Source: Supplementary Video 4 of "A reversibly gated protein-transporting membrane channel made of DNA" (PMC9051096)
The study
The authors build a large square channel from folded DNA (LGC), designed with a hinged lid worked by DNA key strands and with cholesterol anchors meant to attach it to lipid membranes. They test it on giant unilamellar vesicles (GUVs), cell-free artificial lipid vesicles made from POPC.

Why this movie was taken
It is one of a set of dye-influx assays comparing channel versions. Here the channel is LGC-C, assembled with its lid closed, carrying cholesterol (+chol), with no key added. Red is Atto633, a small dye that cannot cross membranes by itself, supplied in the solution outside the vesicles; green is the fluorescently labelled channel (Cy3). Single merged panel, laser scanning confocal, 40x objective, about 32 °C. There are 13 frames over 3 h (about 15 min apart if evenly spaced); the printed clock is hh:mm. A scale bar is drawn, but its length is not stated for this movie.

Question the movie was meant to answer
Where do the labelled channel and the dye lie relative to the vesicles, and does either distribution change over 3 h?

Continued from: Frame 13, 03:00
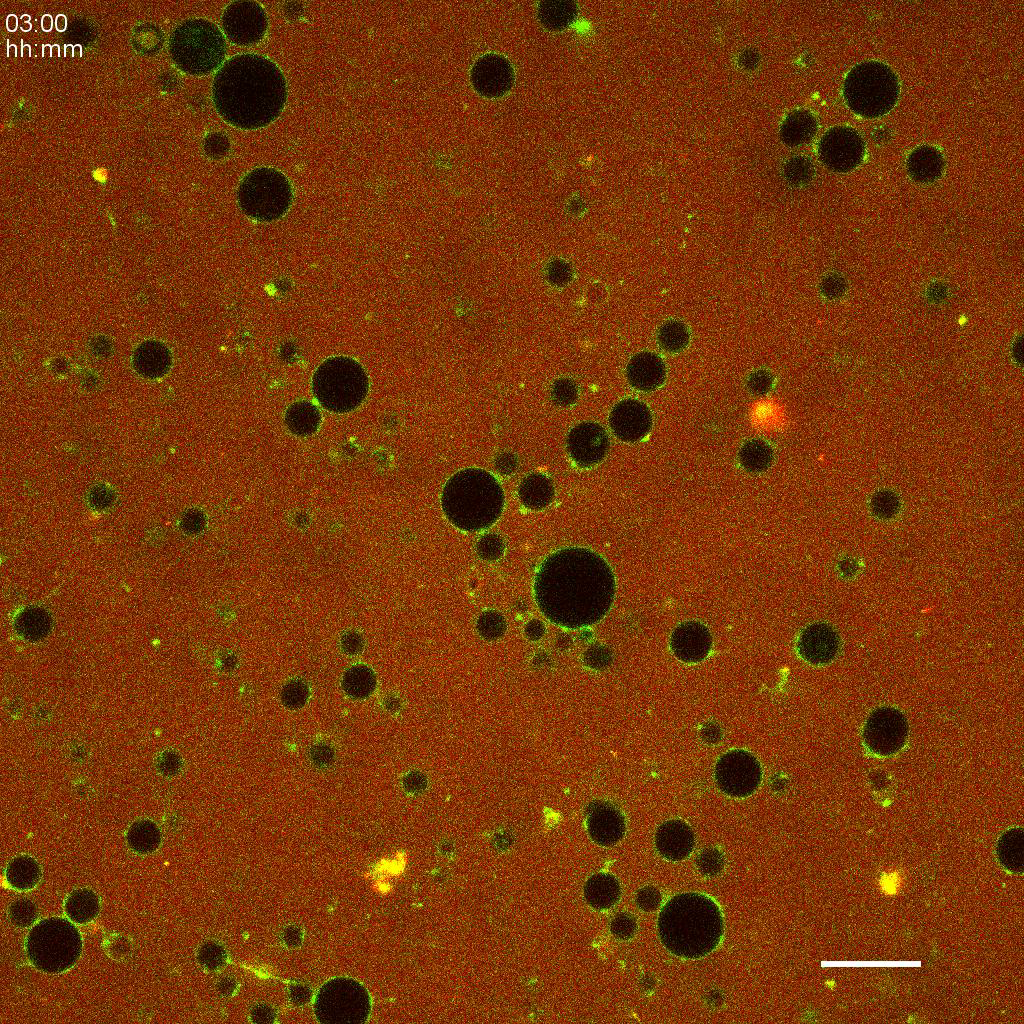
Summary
The system is a cell-free permeability barrier. POPC vesicles start with dye-free lumens in an Atto633 bath, and cholesterol-bearing LGC-C is meant to anchor in their bilayers, with its lid shut and no key present. At 00:00 most channel is in the bath, diffuse or as specks, and rims are faint and patchy. Cy3 then builds up slowly: rims of the larger vesicles average about 1.2 times the bath signal at the start, are broken lines at 00:30, cover free stretches by 01:30, approach twice the bath by 02:00, and rise at about half the earlier rate to 03:00. Single channels or small clusters probably supply this fine coat, and aggregation in the bath probably slows it. Larger clusters behave differently. Some come and go, and a strand lying beside one vesicle from the start stretched to its rim at 01:45 and had drawn back by 02:00. Others last: a spot at one touching pair's junction is present from 00:15 to the end. Throughout, the large lumens stay dark and the vesicles keep their size, so the growing coat neither ruptures the membranes nor lets detectable dye through.

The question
Labelled channel lies in the bath, in aggregates and increasingly on vesicle rims; dye stays in the bath and in some aggregates, outside nearly all clearly resolved vesicles. The channel distribution changes over 3 h, as 00:00, 01:00, 02:00 and 03:00 show; the dye distribution does not, except perhaps in a few small vesicles. The movie answers the question clearly for medium and large vesicles (none of 32 measured gained dye), but only partly for small ones, where out-of-focus bath obscures the lumen. Companion movies help with the cause. Without cholesterol, LGC-C forms no Cy3 rims, so the coat depends on the anchors. With the lid open, 11 of 39 comparable LGC-O vesicles filled by 03:00, all later than 01:30 and most going from dark to bath level within 15 to 30 minutes, although their rims were no brighter. This favours a shut lid over weak binding. Rim signal still cannot show whether each channel spans, and these are single fields from separate preparations; opening the same LGC-C with key during imaging would be the direct test.

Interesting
A small vesicle in the lower-left group brightens slowly inside, from about 0.6 to 0.75 of the bath dye over 3 h, within a Cy3 rim. A slow leak is possible, but a shift in focus competes, and the gradual rise is unlike the abrupt filling seen with LGC-O; confidence is low. A Z-stack and lumen bleaching with recovery would test this.

Two neighbours near the upper-left corner begin with signal inside and lose it. In the smaller, a body bright in both labels fades to about the bath level while a dark ring around it remains, as if sealed contents bleached without being replaced, or moved out of focus. In the larger, bath-like dye and Cy3 clear within 45 minutes, leaving a dark lumen with some Cy3 across its face. This is loss, not influx; its cause is uncertain, and Z-stacks would show whether bath was folded in or overlapping.

A Cy3 clump near the bottom becomes a strand between neighbouring vesicles by 01:00 and persists to 03:00. It could be channel bridging membranes, or a coated lipid tube. The persistence is fairly certain, its nature is not. A lipid dye, DNase and cholesterol-free channel would separate these.

Two vesicles, one of them that larger corner vesicle, keep Cy3 across their faces while excluding dye, and a chain vesicle holds a Cy3-labelled inclusion from the start. Similar face-labelled vesicles occur in the LGC-O movie from its first frame, so this is not special to the closed lid. Enclosed channel or membrane is plausible, with moderate confidence for the inclusion and low for the others. Z-stacks, a lipid dye and an externally added Cy3 quencher would show which signal lies inside.

